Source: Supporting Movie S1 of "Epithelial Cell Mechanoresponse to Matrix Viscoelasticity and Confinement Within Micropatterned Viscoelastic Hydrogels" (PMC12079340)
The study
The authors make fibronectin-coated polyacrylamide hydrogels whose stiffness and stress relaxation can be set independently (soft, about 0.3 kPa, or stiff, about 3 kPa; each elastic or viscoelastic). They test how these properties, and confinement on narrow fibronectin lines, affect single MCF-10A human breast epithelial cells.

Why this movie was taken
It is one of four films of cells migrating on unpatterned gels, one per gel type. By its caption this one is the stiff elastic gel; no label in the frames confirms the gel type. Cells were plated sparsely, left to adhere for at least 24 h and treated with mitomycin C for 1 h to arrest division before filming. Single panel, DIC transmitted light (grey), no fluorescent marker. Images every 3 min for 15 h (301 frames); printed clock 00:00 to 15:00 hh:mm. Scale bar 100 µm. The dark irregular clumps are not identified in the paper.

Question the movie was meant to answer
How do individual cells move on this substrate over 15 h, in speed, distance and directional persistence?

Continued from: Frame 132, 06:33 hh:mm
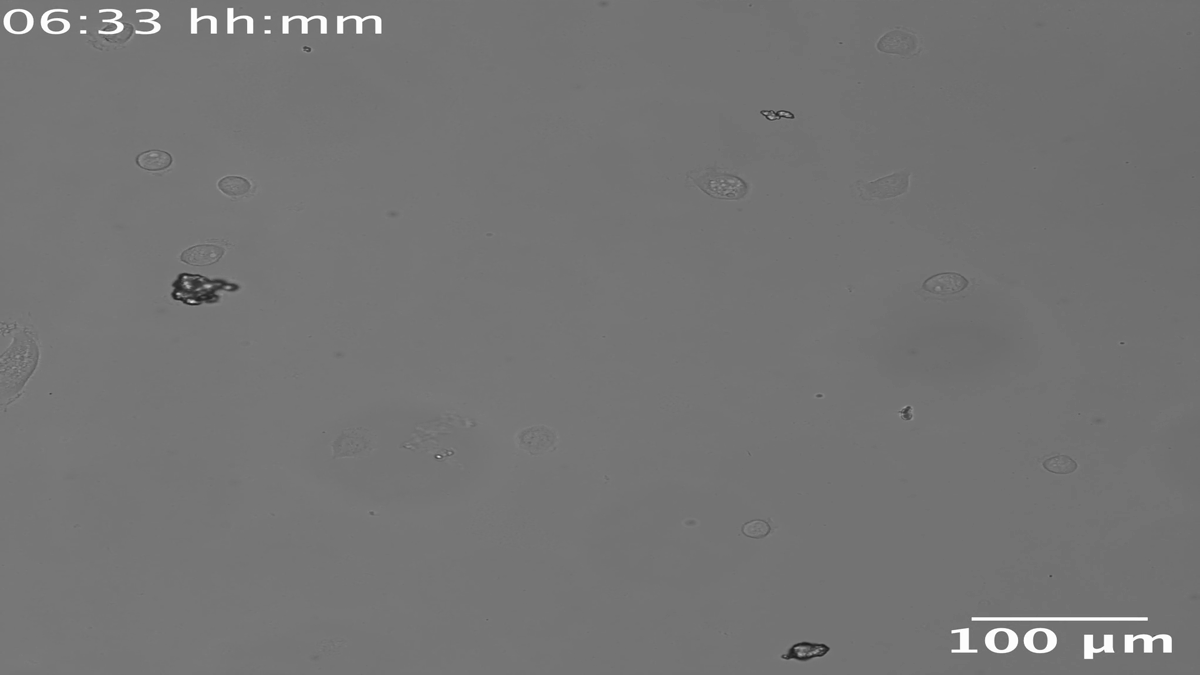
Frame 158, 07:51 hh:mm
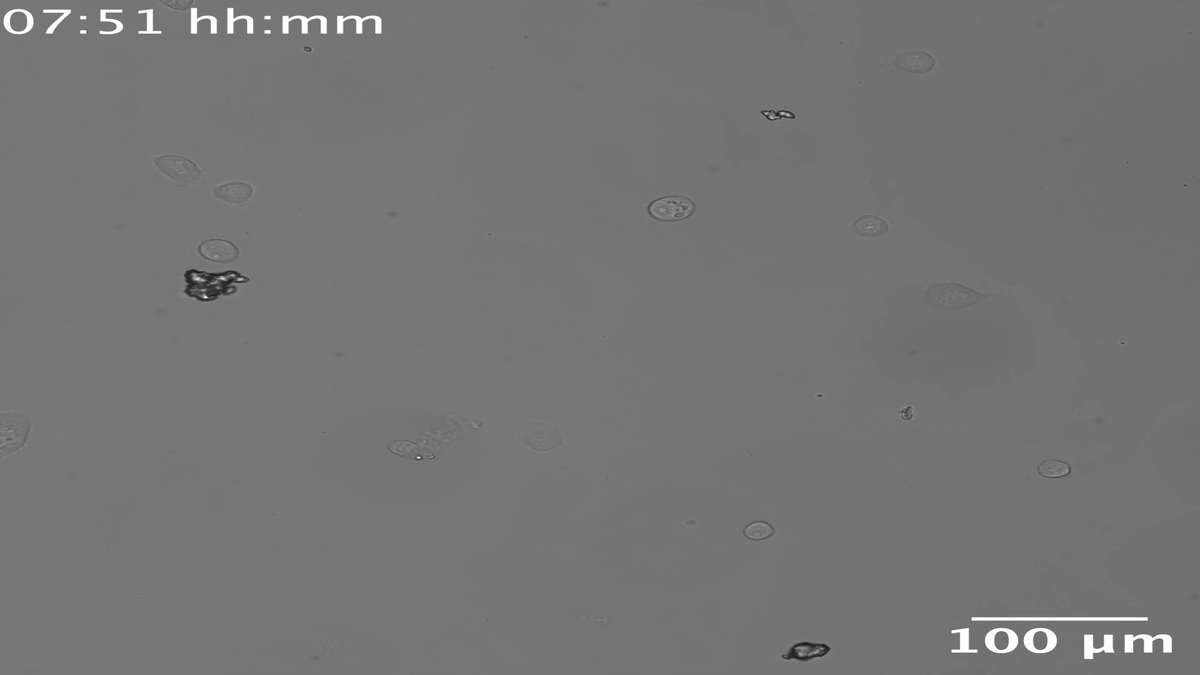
The left-edge cell goes through a larger cycle of spreading and collapse, so the side I said had become a rear had not lost its ability to protrude. From 06:45 it rebuilds a fan toward the interior, and this time the granular body follows into view, lying elongated behind its ruffled lamella by 07:12. The visible margin reaches about 65 µm inward by 07:39, then pulls back nearly 50 µm by 07:51 as the body withdraws toward the edge, some 70 µm lower than at 06:33. Slow extension and retraction at about 4 µm/min suggest adhesions giving way under myosin tension, though much of the cell is now out of view.

The two earlier colliders close until their lamellae touch or nearly touch at 07:06–07:12, with centres about 30 µm apart by 07:15, then separate to nearly 50 µm by 07:33, the right one ruffling on its far side. This second, mutual retreat supports contact inhibition, but they are drawing closer again by 07:51.

The left of the two lower-left cells pushes into the granular patch from about 07:15. The near end of the patch shortens and is pulled toward the cell by 07:51, so this is loose material that cell traction can rearrange.

The clump's cell returns to it around 07:00 and 07:39, tilting it, then shifting it about 7 µm; retethering or renewed pushing could explain this.

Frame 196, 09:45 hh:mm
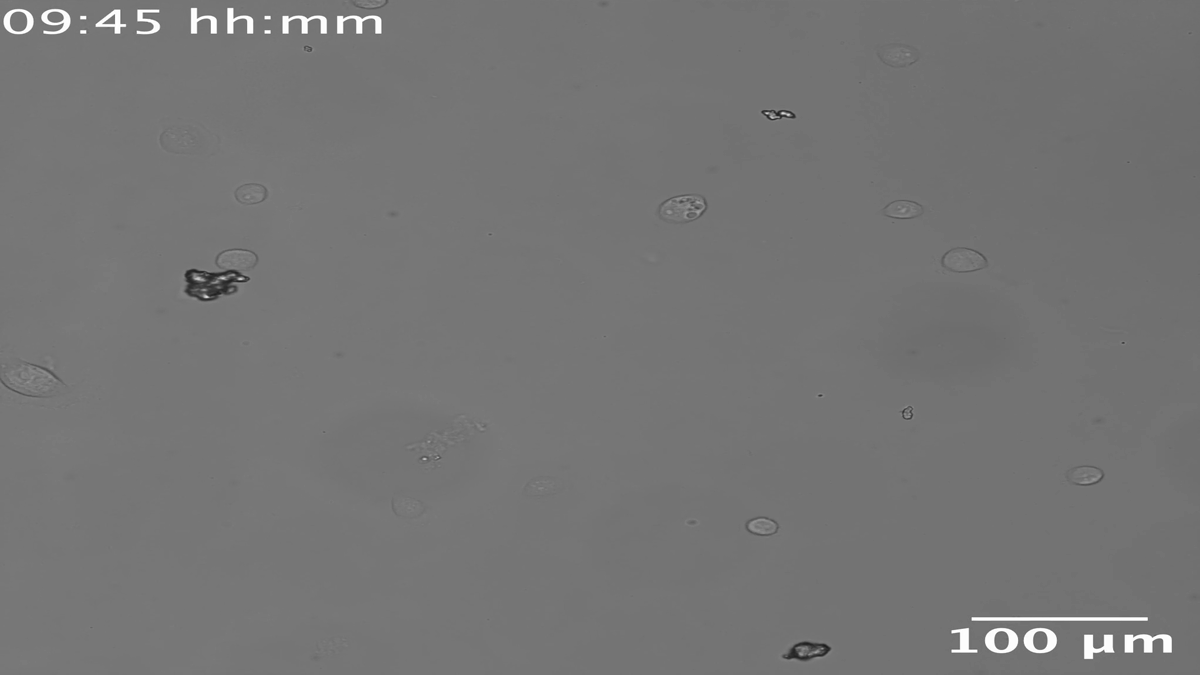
The cells keep trading net progress for repeated turning, and the left-edge cell shows it most clearly. Its granular body leaves the field while ruffles climb along the edge. A large granular body, almost certainly the same cell, re-enters by 09:06 as a rounded cell roughly 110 µm higher, already extending a jagged lamella inward. It follows that front about 25 µm by 09:27, then moves down and outward by about 35 µm, so even a followed front is short-lived.

The two colliders' facing edges come within about 10 µm near 08:09, then their centres separate from about 40 to over 60 µm by 09:24. With no contact resolved, chance turning could explain this as well as contact inhibition. The left cell stays thin and broad until it becomes more compact by 09:45.

The lower-left cell that reached the granular patch lies under its end around 08:03–08:21 and crawls clear by 08:39, leaving the patch compacted and rearranged. Loose material is thus no barrier, and the cell does not stay with it.

The clump's cell circles against its clump again, yet the clump shifts only briefly, by about 4 µm, so contact does not always transmit enough force to carry it. On the right, one cell turns at each end of a run of nearly 60 µm rightward at about 1.2 µm/min; speed persists while direction does not.

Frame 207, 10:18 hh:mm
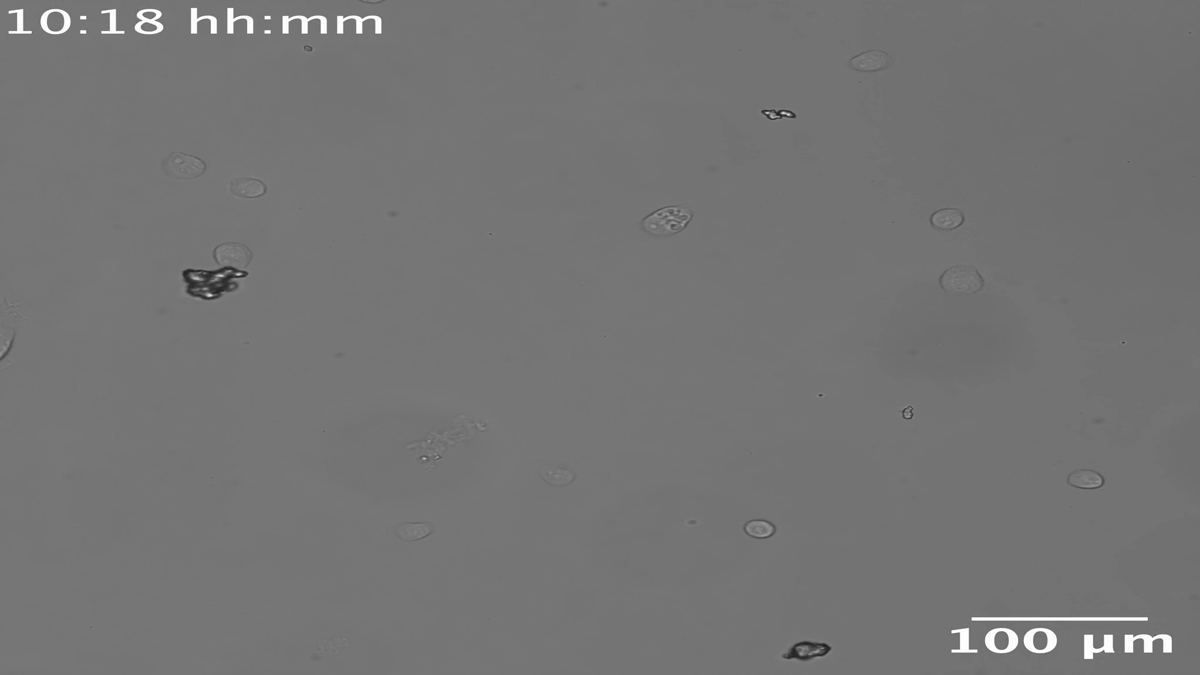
The left-edge cell withdraws again, and this time the order of events is clear. Its inward end narrows to a point by 09:51, then retreats about 20 µm by 09:57, more than 3 µm/min, and leaves a smooth, rounded margin. That fits a rear whose adhesions give way under myosin tension. Ruffles then reappear along its upper side by 10:03–10:06, and the visible part of the body moves some 35 µm up along the edge of the field by 10:15, so the new front does set direction, at right angles to the old one.

The clump's cell crawls up and left, opening a visible gap by about 09:57–10:00, then circles back to the clump's upper edge. The clump barely moves throughout, which further weakens a firm tether; active turning explains the loop better.

The two colliders close from about 70 to 40 µm between centres by 10:06 and then hold that distance as the left one turns away, without contact. On the right, the compact cell holds a rightward run of about 25 µm. The lower-right cell makes a small counterclockwise loop, its faint ruffles lying left at 09:51, below at 10:03 and right at 10:15; it covers about 40 µm and makes almost no net progress.

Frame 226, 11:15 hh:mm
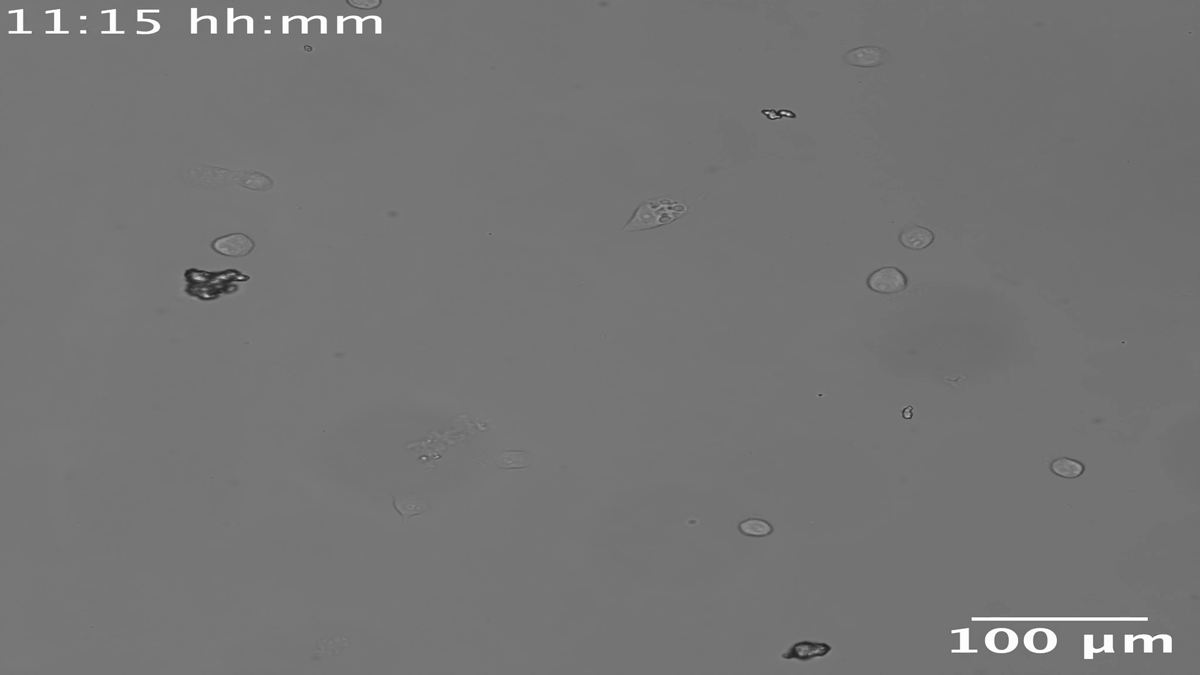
The two earlier colliders now meet and, this time, stay together. The left one thins and spreads toward its neighbour; their margins abut by 10:57, and a bridge joins them from 11:03. Instead of pulling apart, the left cell flattens further while the compact cell stays attached to its side at 11:15. Whether a cadherin junction forms cannot be seen, but the same pair that separated after an earlier touch now tolerates it. In neural crest cells, E-cadherin favours stable contacts and suppresses contact inhibition [PMC4552721]; these epithelial cells may be closer to that state at some moments than others.

On the right, the lower of two neighbours climbs toward the upper one, and by 10:51 only about 5 µm separates their bodies, with centres about 30 µm apart. Its ruffles had already moved to its left side by 10:42–10:45, before the closest approach. It then runs about 40 µm leftward in 30 min (about 1.3 µm/min) and curves down, away from its neighbour, while the upper cell flattens and drifts about 10 µm the same way. No contact is resolved, so a turn already under way explains this better than either repulsion or sliding past.

The clump's cell dithers above it and ends with a clear gap, leaving it essentially unmoved. The left-edge cell pushes ruffles inward by 10:57, briefly shows its margin at 11:06, then withdraws from view, another unsustained protrusion.

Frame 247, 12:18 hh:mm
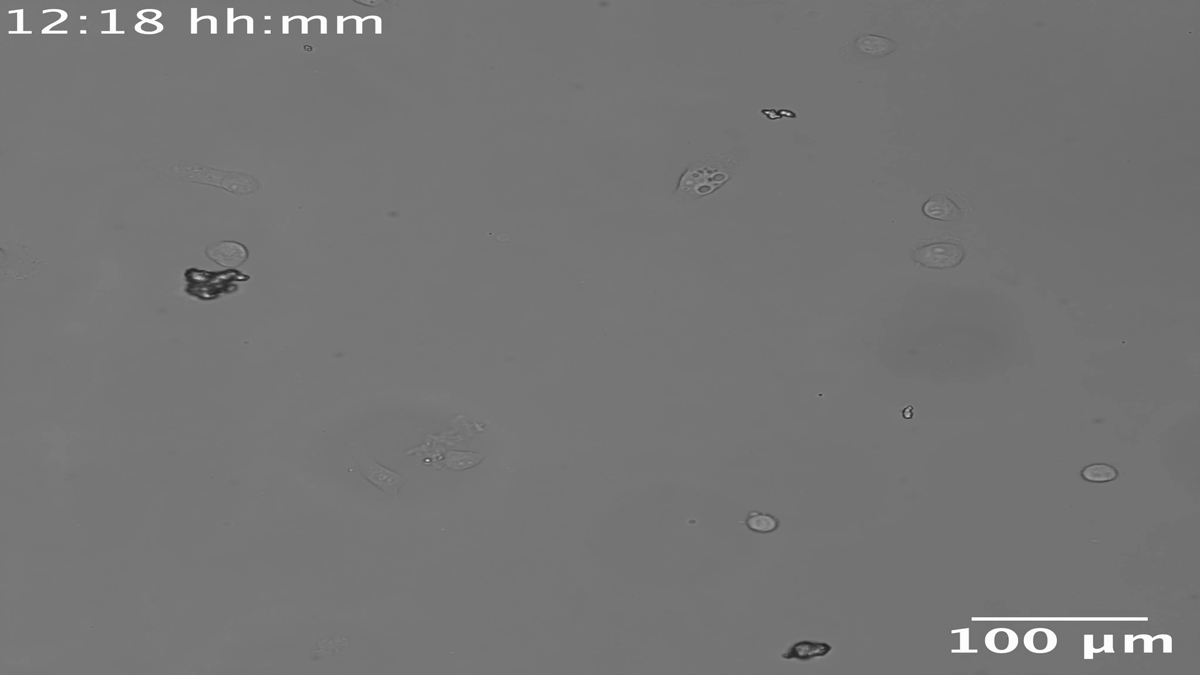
The two former colliders stay joined. By 11:33 the flattened left cell and its neighbour share one elongated outline with a curved boundary between them, and the boundary is still there at 12:18. That argues for a lasting cell–cell adhesion, probably cadherin-based; cell fusion is unlikely while the boundary persists.

The leftward runner on the right does not simply reverse: it goes round, from left through below (11:21) to right (11:39–11:57) and then up, a counterclockwise arc, ending about 46 µm between centres from its neighbour. The turn happens with clear gel between the pair, so internal steering explains it better than contact.

The granular upper cell keeps one heading for about 45 µm, slowing late, and pulls in its pointed tail, as expected if rear adhesions release. Its ring-like vesicles now look larger, perhaps macropinosomes or stress vacuoles. The lower-right cell tapers at 12:06, then rounds up further right, probably extension followed by rear retraction. The left of the lower-left cells stretches into a spindle, while the right one reaches the granular patch and pushes against it by 12:09.

The clump's cell makes small circuits and returns to its upper edge without moving it, so contact alone does not load the clump. The left-edge cell bulges in around 11:30, withdraws by 11:48 and shows again briefly at 11:57, without commitment.

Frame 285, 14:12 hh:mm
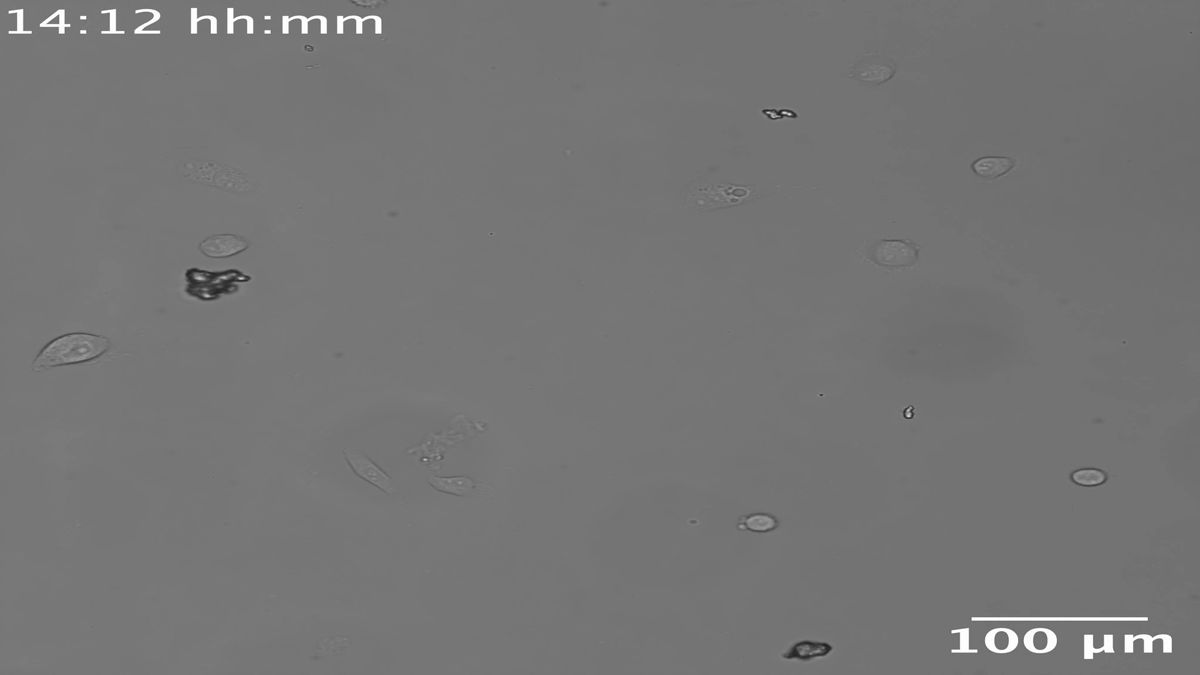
The left-edge cell finally carries its whole body well into the field, so "without commitment" no longer fits its protrusions. It enters by 12:51 behind a faint lamella, and between 13:15 and 13:33 the body follows that front about 50 µm inward and down, near 3 µm/min. It then loops clockwise rather than losing its front: faint ruffles lie below it at 13:36, to its left at 13:45, above at 13:57 and to its right by 14:06–14:12. The body goes down, left, up and right again, rounding in mid-loop and tapering at its rear at the end.

The joined pair above the clump stays together, with a visible boundary and small vesicles in both cells, so this contact has held for three hours. The right-hand neighbours drift apart, from about 46 to 105 µm between centres, while the lower one completes a counterclockwise loop of over an hour. The lower-right cell stretches, then shortens about 20 µm leftward by 13:15 and partly returns.

Of the lower-left cells, the left one remains a narrow spindle; the right one pulls free of the granular patch by about 13:45 and begins to elongate.

The vesicle-rich upper cell flattens, and one large ring comes to dominate. Vesicle fusion or macropinosome turnover is plausible, but a focus change could also hide some. The clump's cell circles slowly beside an unmoved clump, so proximity alone is not enough to load it.

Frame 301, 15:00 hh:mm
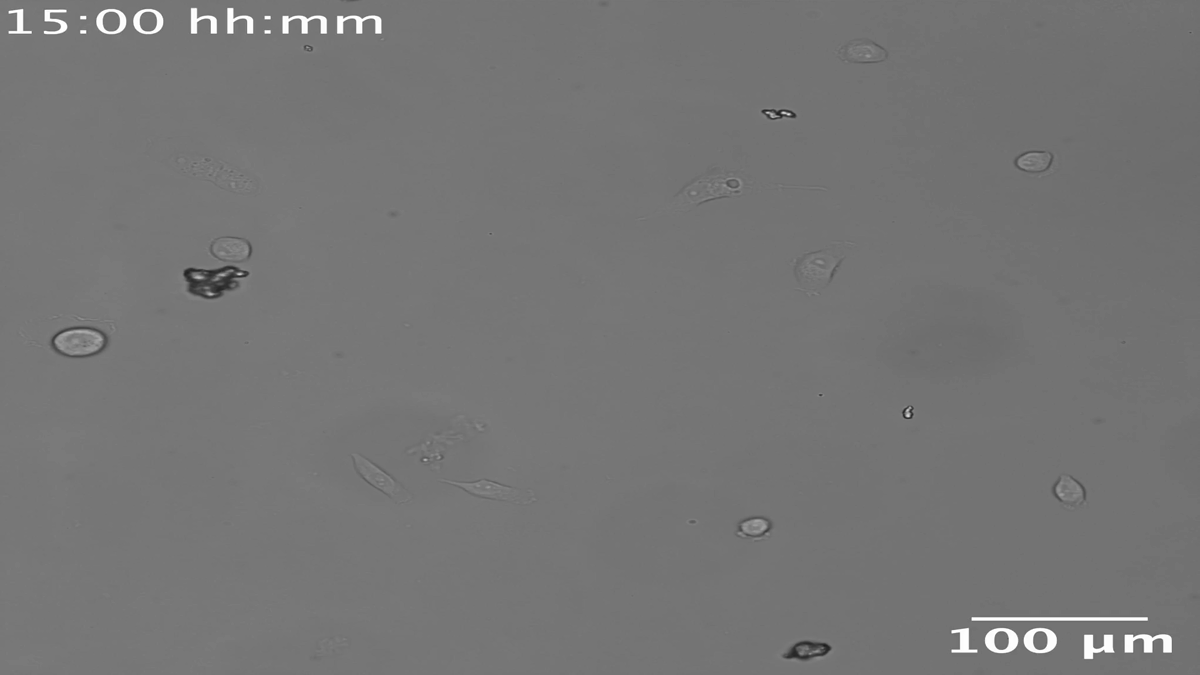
The left-edge cell ends the film by crawling in a second loop, now counterclockwise, apparently because its front travels around its own margin. Faint ruffles lie to its right at 14:18, curve over the top by 14:27, sit to the left at 14:36, below at 14:45, to the right at 14:54, and reach the upper side again by 15:00. The body follows right, up, left, down and back, covering roughly 150 µm in 48 min, about 3 µm/min, but ending within 15 µm of its start. Having just circled the other way, it has no fixed handedness. A laterally propagating actin/Rac wave is plausible. The body looks compact and rounded throughout, so rounding does not mean loss of the front: the thin lamella can be nearly invisible.

The small lower cell circles in the same manner on a much smaller scale, looping within some 10 µm about every quarter of an hour. The clump's cell turns in place beside an unmoved clump, and the joined pair above it does not separate. The two right-hand neighbours instead run apart, about 47 µm leftward and down and 25 µm rightward, ending near 165 µm between centres without contact. To the end, then, direction is less stable than speed, so distance travelled far exceeds displacement in most cells. The two lower-left cells end as elongated spindles that barely move.

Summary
MCF-10A cells crawl by extending a ruffled lamella, probably pushed by actin, and withdrawing the rear, probably through myosin pull and adhesion release. Bodies often moved about 1–2 µm/min, but fronts kept sliding around the cell margin, so many cells curved or circled. By 01:39 the cell below the large clump had crawled beneath it, moved it and emerged on its far side; it then looped back repeatedly and displaced the clump again around 06:15. Between 02:39 and 04:33 another cell ran about 120 µm while this one covered over 200 µm and ended about 30 µm from its start. Encounters had different outcomes: a granular cell at the left edge overlapped a neighbour and let go (03:33–04:09); two cells above the clump touched, repolarised and parted (04:42–05:00), then met again around 11:00 and stayed joined to the end. Contact inhibition is therefore conditional. The left-edge cell spread and collapsed at about 4 µm/min (06:06–07:51), then entered the field and looped in both senses at about 3 µm/min (13:15–15:00). By 15:00 two lower-left cells were spindle-shaped.

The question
Largely. Distances here allow for the film's 1.8-fold vertical squeeze. Five cells that could be followed throughout averaged about 0.6–1.2 µm/min, with paths of roughly 550–1,100 µm but net displacements of only about 20–170 µm; path length depends on smoothing. The broad upper cell ends about 20 µm from its start; the small lower cell lies about 70 µm away at 01:39 but about 40 µm away at 15:00. Persistence was short because cells turned, often completing loops in about 15 to 85 min, not because they stopped. In the companion film labelled stiff viscoelastic, five cells barely moved (net about 5 µm or less). That contrast fits elastic support aiding migration at this stiffness, but one field per gel cannot establish it.

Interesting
First, the lamella circulates around the margin and the body follows: about 35–40 min a lap in the compact cell above the clump (01:21–02:36), both directions in the left-edge cell (13:15–15:00), and tight loops about every 15 min in the small lower cell late on. The circling is clear; a travelling actin/Rac wave is a guess. A Rac biosensor or LifeAct imaging, with Arp2/3 or myosin inhibition, would test it.

Second, the same pair that separated at 04:57 remained joined from about 11:03 to 15:00. In neural crest cells E-cadherin favours stable contact over contact inhibition [PMC4552721]; whether a junction forms here is untested. E-cadherin imaging or blocking antibody would show it.

Third, the clump lies in nearly the same place and pose at 01:39, 10:18 and 15:00, despite being displaced at 06:15. It swung only partly back by 06:24; the rest came at 07:42–07:51, with the cell against it. Rocking onto a stable face, a flexible attachment, or renewed pushing could explain this; nudging it with a micropipette would reveal recoil. A separate granular patch between the lower-left cells is not cell residue: it drifted in around 03:51–04:09, and both cells later crawled into it and left.

